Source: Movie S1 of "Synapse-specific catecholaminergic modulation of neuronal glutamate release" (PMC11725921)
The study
The authors image and manipulate motor neurons (MNs) innervating body wall muscles of third-instar Drosophila larvae, asking whether octopamine from type II MNs affects glutamate transmission by type I MNs (Ib and Is), and how.

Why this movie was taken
It records native activity in an intact larva restrained in a linear PDMS chamber, where it can only crawl in place. Type II axon terminals express cytosolic GCaMP6f (Tdc2-LexA). Muscle expresses SynapGCaMP6f, which localizes to the postsynaptic density and brightens when calcium enters through glutamate receptors, so it reports transmission. Both use the same sensor, shown in grey; the axon types are told apart by shape, but none is labelled in the image. Left: live image. Right: traces from that recording; top, orange, type II MN scored on or off; bottom, blue, type Ib change in ∆F/F. The horizontal axis has no printed unit (possibly frame number); the vertical line appears to mark the current position. Feeding state, frame interval and scale are not given.

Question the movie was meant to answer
What activity patterns do type II and type Ib inputs show during restrained locomotion, and how do they relate in time?

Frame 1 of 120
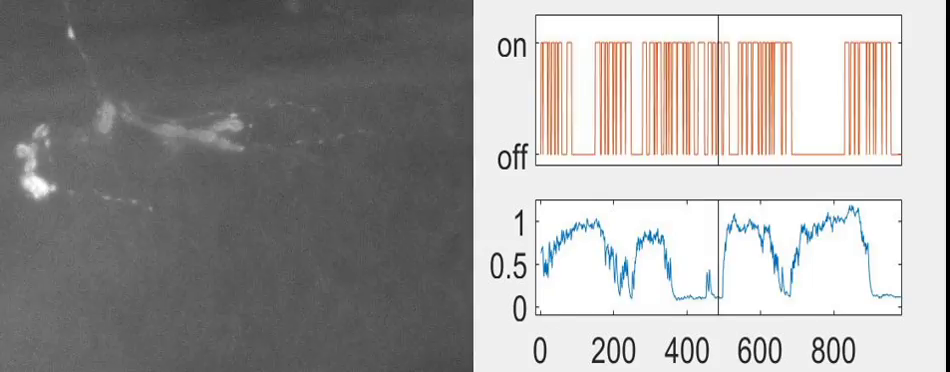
Two kinds of motor input meet on the larval body wall muscles here. Type I motor neurons release glutamate from large boutons; the resulting calcium entry through postsynaptic receptors brightens muscle SynapGCaMP6f, so the broad, lobed profiles are most likely type Ib postsynapses. Type II axons, known from other work to release octopamine from small varicosities, carry GCaMP6f in their own cytosol, so the thin beaded strands probably show presynaptic calcium in those axons. In crawling larvae, type Ib neurons fire prolonged bursts as each segment contracts, and octopamine acts more slowly, through G-protein-coupled receptors. The experiment asks whether native type II activity is timed so that it could modulate glutamate release.

The cursor already sits near 485, so the clip seems to open partway through the plotted recording. There, the type Ib trace lies near 0.1 ∆F/F, in a quiet interval after a brief small burst and just before a steep rise, while type II is switching rapidly on and off. The type II axon is therefore active around a time when type Ib transmission is low. The central boutons are only moderately bright, but the cluster beside them is much brighter, perhaps because that synapse is active separately or expresses more sensor; one frame cannot distinguish these.

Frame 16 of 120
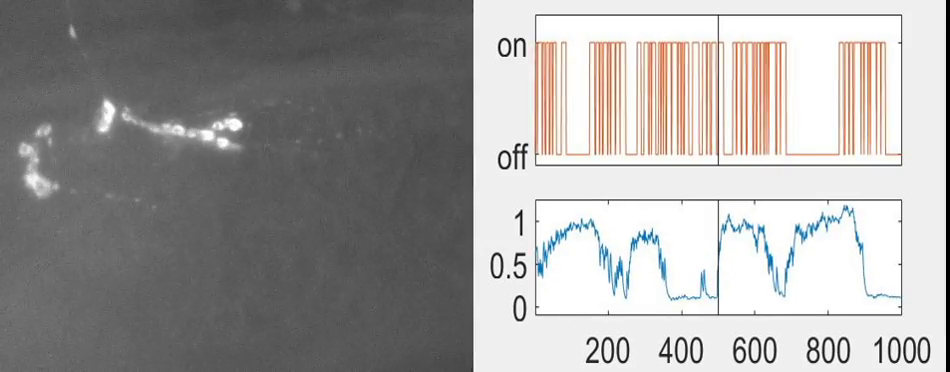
The type Ib motor neuron has just begun a burst, and glutamate is opening receptors along its whole central terminal. The postsynapses stayed dim until frame 13, stepped up together at frame 14 and were brighter still by 16, matching the steep rise at the cursor near 500. This near-simultaneous onset suggests action potentials invading the whole arbor. Several boutons show bright rims around darker centres, as expected if muscle SynapGCaMP6f wraps each presynaptic bouton.

The neighbouring cluster brightened and dimmed repeatedly while the central boutons stayed quiet, so its earlier brightness reflected at least partly its own activity, probably short bursts from a separately driven input.

The type II strands, active at the start both beside the cluster and beyond the Ib fork, faded steadily to a low at frames 13 to 15. At frame 16 they brighten again together, about two frames after the Ib step. Type II calcium was therefore at its lowest as Ib transmission began, so this new type II event cannot have triggered the Ib burst, although octopamine from earlier activity could still be present. The cursor advanced about one unit per movie frame, supporting a frame-number axis.

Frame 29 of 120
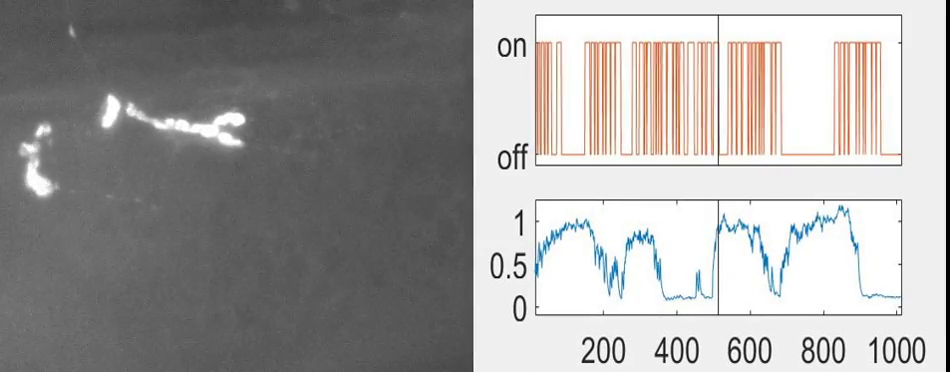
The type Ib motor neuron keeps firing, and its burst climbs towards a plateau as glutamate-driven calcium entry outpaces clearance at the postsynapses. The central boutons grow brighter along the whole arbor while the Ib trace rises to about 0.9 ∆F/F. The dark bouton centres fill in, probably through display saturation and scattered light rather than a change in synapse structure.

The muscle under this terminal is probably contracting. From about frame 17 the Ib terminal moves steadily, its far end more than its forked end, while the neighbouring cluster and the type II strand beside it stay almost still. Movement that follows the rise in transmission and is confined to one terminal fits local muscle shortening better than a shift of the whole larva.

The type II event peaks at frames 17 to 20 in every visible strand, beyond the Ib fork and beside the cluster, then decays gradually to about a quarter of its peak by 29. The type II trace is about to drop to off at the cursor. Because Ib transmission rises as type II calcium falls, it does not need concurrent type II calcium, though octopamine's effects could outlast that signal.

The neighbouring cluster still pulses every few frames, consistent with a separately driven input in short bursts.

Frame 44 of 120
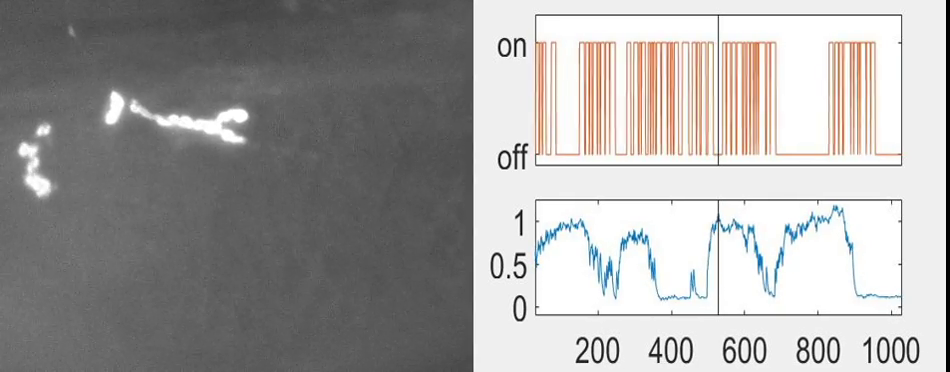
The type Ib motor neuron holds its burst at a plateau of about 1 ∆F/F while type II calcium is low, so strong transmission continues without concurrent type II activity. The type II trace stays off at the cursor. The last of the previous type II event drains from the beads by about frame 34, and no new event appears. Octopamine released earlier could still be acting through slower receptor signalling; this pause cannot exclude that.

The Ib terminal goes on shifting relative to the nearly stationary neighbouring cluster, though more slowly, so its muscle is probably still shortening under sustained glutamate drive.

The neighbouring cluster dims by frame 34, recovers by 37, dims again at 39 and is bright at 41 and 44. Because its postsynaptic signal can drop within a few frames, the sustained Ib signal probably requires continuing glutamate release rather than slow sensor decay. The trace supports this plateau better than the image, where saturated boutons would hide modest changes. The mismatched rhythms strengthen the case for separately driven inputs.

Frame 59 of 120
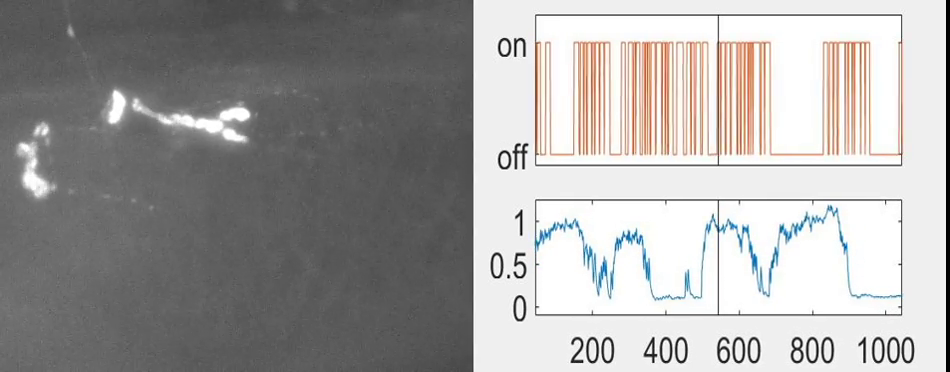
The type II motor neuron ends its pause and fires a new event while the type Ib burst is still under way. Between frames 54 and 57, calcium rises nearly together in the fine axon running down to the Ib terminal, in beaded branches beyond the forked boutons, and in a separate strand beside the neighbouring cluster. The type II trace switches on at the cursor, near 540. Such widespread onset suggests action potentials invading many branches of one arbor, though the frames cannot show that all the branches belong to a single neuron. Octopamine is probably released along them, but GCaMP reports calcium, not release.

Type Ib transmission gets no obvious immediate boost: its trace has slipped from about 1.05 to 0.9 ∆F/F, and the boutons look slightly less saturated by frame 59. That decline seems to begin before the type II event, so type II need not have caused it; slower octopamine effects remain possible. The terminal has almost stopped moving by about frame 50 and keeps its new position, as if its muscle now holds a steady contraction.

The neighbouring cluster no longer falls back to its earlier lows between pulses. Its synapses became persistently brighter during the type II pause, so the firing now starting cannot explain that shift.

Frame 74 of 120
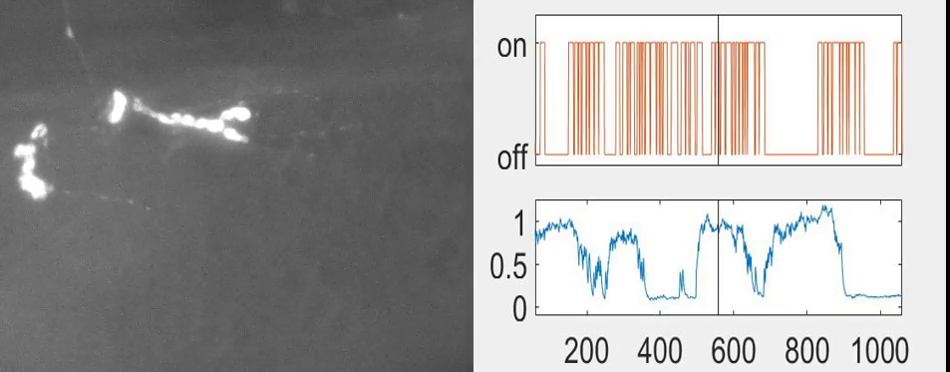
The type II motor neuron has moved from an isolated event to repeated firing, while the type Ib burst holds. Calcium in the type II beads ebbs by frame 64, rises again at 67 to 69 in the strand beside the neighbouring cluster and in branches beyond the Ib fork, then starts to fade by 74. The type II trace near the cursor also switches on and off repeatedly. Shared re-brightening across separate strands again suggests spikes invading a common arbor, or co-driven arbors. Repeated events like these could sustain octopamine release better than one, though release is not measured.

Type Ib transmission stays near 0.9 ∆F/F, so the earlier slip looks more like plateau fluctuation than the burst ending. No step follows each type II event, but saturation limits what the boutons can show.

The neighbouring synapses dip once more at about frame 65, then brighten by 68 and stay bright to 74 with only small ripples. Their input is probably firing almost continuously, completing a change that began during the type II pause. The last step up roughly coincides with the second type II event, but one overlap cannot establish a link, and the start of the change came without type II firing.

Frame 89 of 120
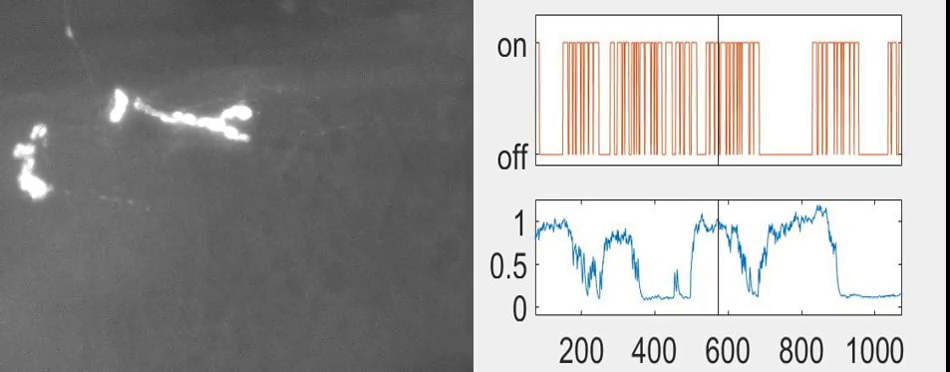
The type II motor neuron completes another cycle of calcium clearance and firing, and its activity now looks rhythmic. Calcium in the beads sinks to a low around frames 77 to 79, rises together by 81 in the branches beyond the Ib fork and in the strands beside the neighbouring cluster, holds to 84, and fades by 89. Onsets near frames 55, 67 and 81 are about 12 to 14 frames apart, so the neuron is probably firing spike bursts, with calcium pumped out or buffered between them. Pulsed octopamine release could merge into a steadier signal, because its receptors act slowly.

Type Ib transmission drifts from about 0.9 to 1 ∆F/F without following each type II pulse, and that rise is no larger than the plateau's usual fluctuation. The neighbouring synapses stay bright through the type II trough, so their sustained activity does not track type II calcium from moment to moment. Neither result excludes slower modulation.

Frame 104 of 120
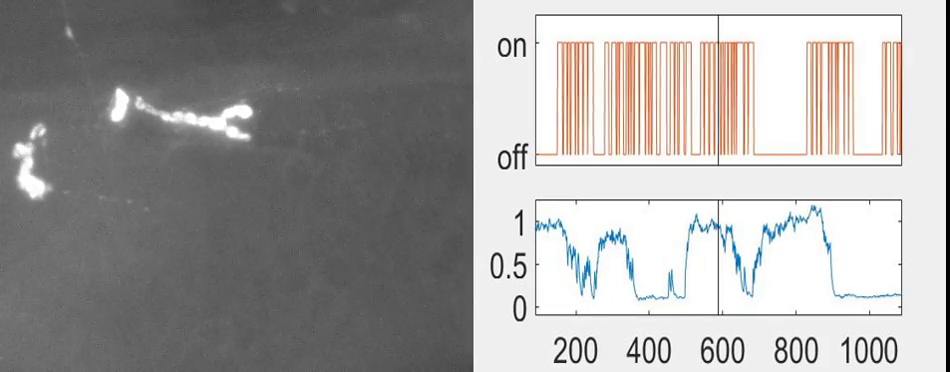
The type II motor neuron fires a fourth burst in its series, supporting a regular rhythm. Calcium in its beads bottoms out around frames 92 to 94, then from 95 rises together in the axon leading to the Ib terminal, in the branches beyond the fork and in the strand beside the neighbouring cluster; it ebbs from 101 to 104. The onset comes about 14 frames after the last, the same interval as before. The matched rise and fall across separate strands again suggests shared spiking rather than local calcium events.

Type Ib transmission stays high, near 0.9 to 1 ∆F/F, through both trough and burst. By frame 104 the central boutons, and slightly the neighbouring synapses, look less saturated, perhaps a small drop in glutamate-driven calcium entry.

Further along the plotted recording, Ib activity begins to recover near 680, just before a type II epoch ends, and keeps climbing past 700 while type II stays off. Concurrent type II firing is therefore not required to sustain an Ib burst, though lingering octopamine could still tune its strength.

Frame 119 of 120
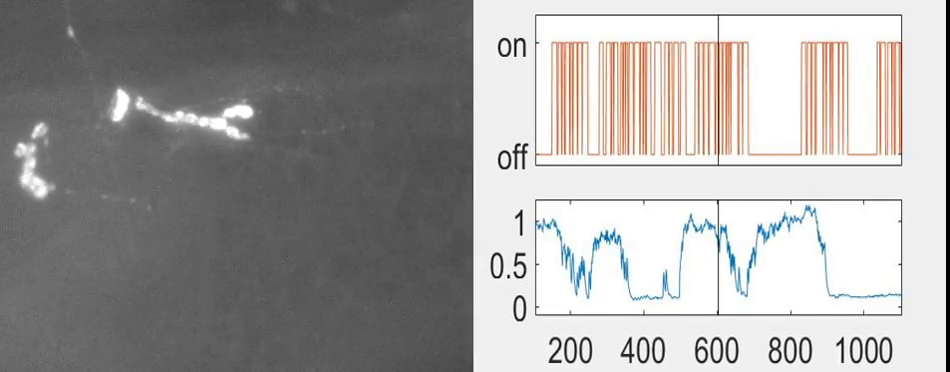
The type II motor neuron fires a fifth burst as both glutamatergic inputs begin to waver. Calcium in its beads ebbs to a low near frame 111, then from 112 rises together in the axon above the Ib terminal, in branches beyond the fork and in strands beside the neighbouring cluster, before fading through 119. This onset comes about 17 frames after the last, the longest gap so far, so the rhythm may be slowing.

The neighbouring synapses dim briefly at about frame 106, recover by 112, dim more sharply by 117 and partly recover by 119; glutamate release there is probably lapsing intermittently. The Ib trace dips to roughly 0.7 ∆F/F around the cursor near 600, and individual central boutons become easier to resolve, most clearly at 118. Type II calcium is unlikely to be imposing these lapses: the first comes while it is falling, Ib brightness starts to slip at about 111, just before the type II onset, and earlier bursts produced no such dips. The Ib terminal does not slide back during its lapse, so its muscle probably does not relax measurably.

Further along the plot, Ib collapses by about 680 while type II keeps cycling, and stays silent after 900 although type II fires until about 960 and again after about 1,030. Type II activity alone therefore does not sustain Ib transmission; whether octopamine tunes its strength needs manipulation.

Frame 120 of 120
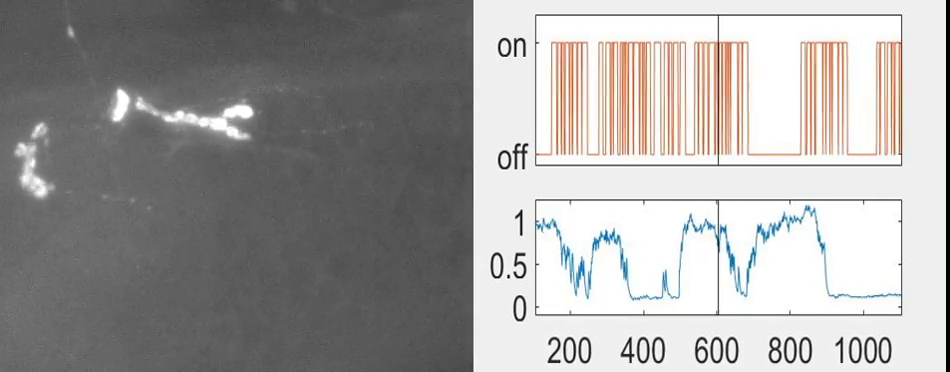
The system barely changes in this last frame: the type II axon is still clearing calcium after its fifth burst, with beads beside the neighbouring cluster only marginally fainter, while both glutamatergic synapses stay active. The plotted Ib trace rebounds to about 0.9 just past the cursor before its larger decline, so the dip near 600 is a brief lapse in transmission, not the burst's end.

Over the clip, the two inputs run on different timescales. Type II calcium pulses every 12 to 17 frames, whereas the Ib synapse holds one burst for about 100 frames without following each pulse. The motor circuit therefore probably drives Ib firing separately, and repeated type II bursts may deliver octopamine as a slower, overlapping background signal. The full traces show each input active without the other, so any modulation is not a one-to-one trigger; testing it needs type II activity or octopamine receptors to be manipulated.

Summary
Type Ib motor neurons release glutamate onto body wall muscle, where calcium entering through receptors brightens SynapGCaMP6f. Type II axons carry GCaMP6f themselves, so their beads report presynaptic calcium; octopamine release is inferred.

At frame 1 (cursor near 485), the type II beads are active while the probable Ib synapse is quiet, near 0.1 ∆F/F. Type II calcium then falls to a low. At frame 14 the whole Ib terminal lights up, and the trace climbs to about 1 by frame 44. A type II event starts about two frames later, at 16, peaks at 17 to 20 and drains away by about 34. From about frame 17 to 50 the Ib terminal also moves relative to its neighbours and then holds its position, so its muscle is probably contracting. The type II axon fires repeatedly later, with onsets near 55, 67, 81, 95 and 112, while Ib transmission persists. Both glutamatergic synapses waver towards the end, and the plotted Ib trace then briefly rebounds.

Central circuits probably supply each input with its own firing pattern, and slow octopamine signalling could overlay fast glutamate transmission.

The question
The movie answers partly. Type II axons fire brief, repeated calcium events grouped into epochs, whereas the type Ib input fires long bursts. They overlap without one-to-one coupling: type II is active while Ib is quiet (frame 1), Ib stays high during a type II pause (frames 34 to 54), and both are active together (frames 56 to 120). The one Ib onset filmed comes at a type II low. The full traces agree: Ib is high from about 700 to 830 with type II off, and low from about 370 to 450 with type II cycling.

Saturated boutons, on/off scoring, one preparation and unknown frame timing limit the analysis. The movie cannot show whether octopamine changes glutamate transmission.

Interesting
1. Type II pauses begin near each of three Ib upstrokes in the traces (about 250, 500 and 690). Central circuits might give the neurons a preferred phase. Confidence is low: another pause, near 90 to 150, falls within an Ib burst, and in stick insects drug-evoked rhythms of octopaminergic neurons and leg motor neurons showed no phase coupling [PMC6108493]. Cross-correlation with shuffled controls across larvae, plus dual recordings in the nerve cord, would test it.

2. Type II events recur every 12 to 17 frames, starting within about a frame of each other in separate strands, including those beside the neighbouring cluster, which do not move with the Ib terminal. This suggests rhythmic spike bursts invading a shared or co-driven arbor that reaches more than one muscle. Confidence is moderate for synchrony and low for a stable rhythm, with only five onsets. Timed recordings of type II somata and terminals, with sparse labelling of single neurons, would test it.

3. The neighbouring synapses pulse while the Ib terminal is quiet, shift to sustained brightness from about frame 40, while type II is silent, and dip at 106 and 117, the second dip close to the Ib lapse at 118. Separate inputs may share a brief loss of central drive, but focus could contribute. Confidence is moderate for separate inputs and low for a shared lapse. Labelling Ib and Is axons, with a calcium-insensitive reference marker, would test it.

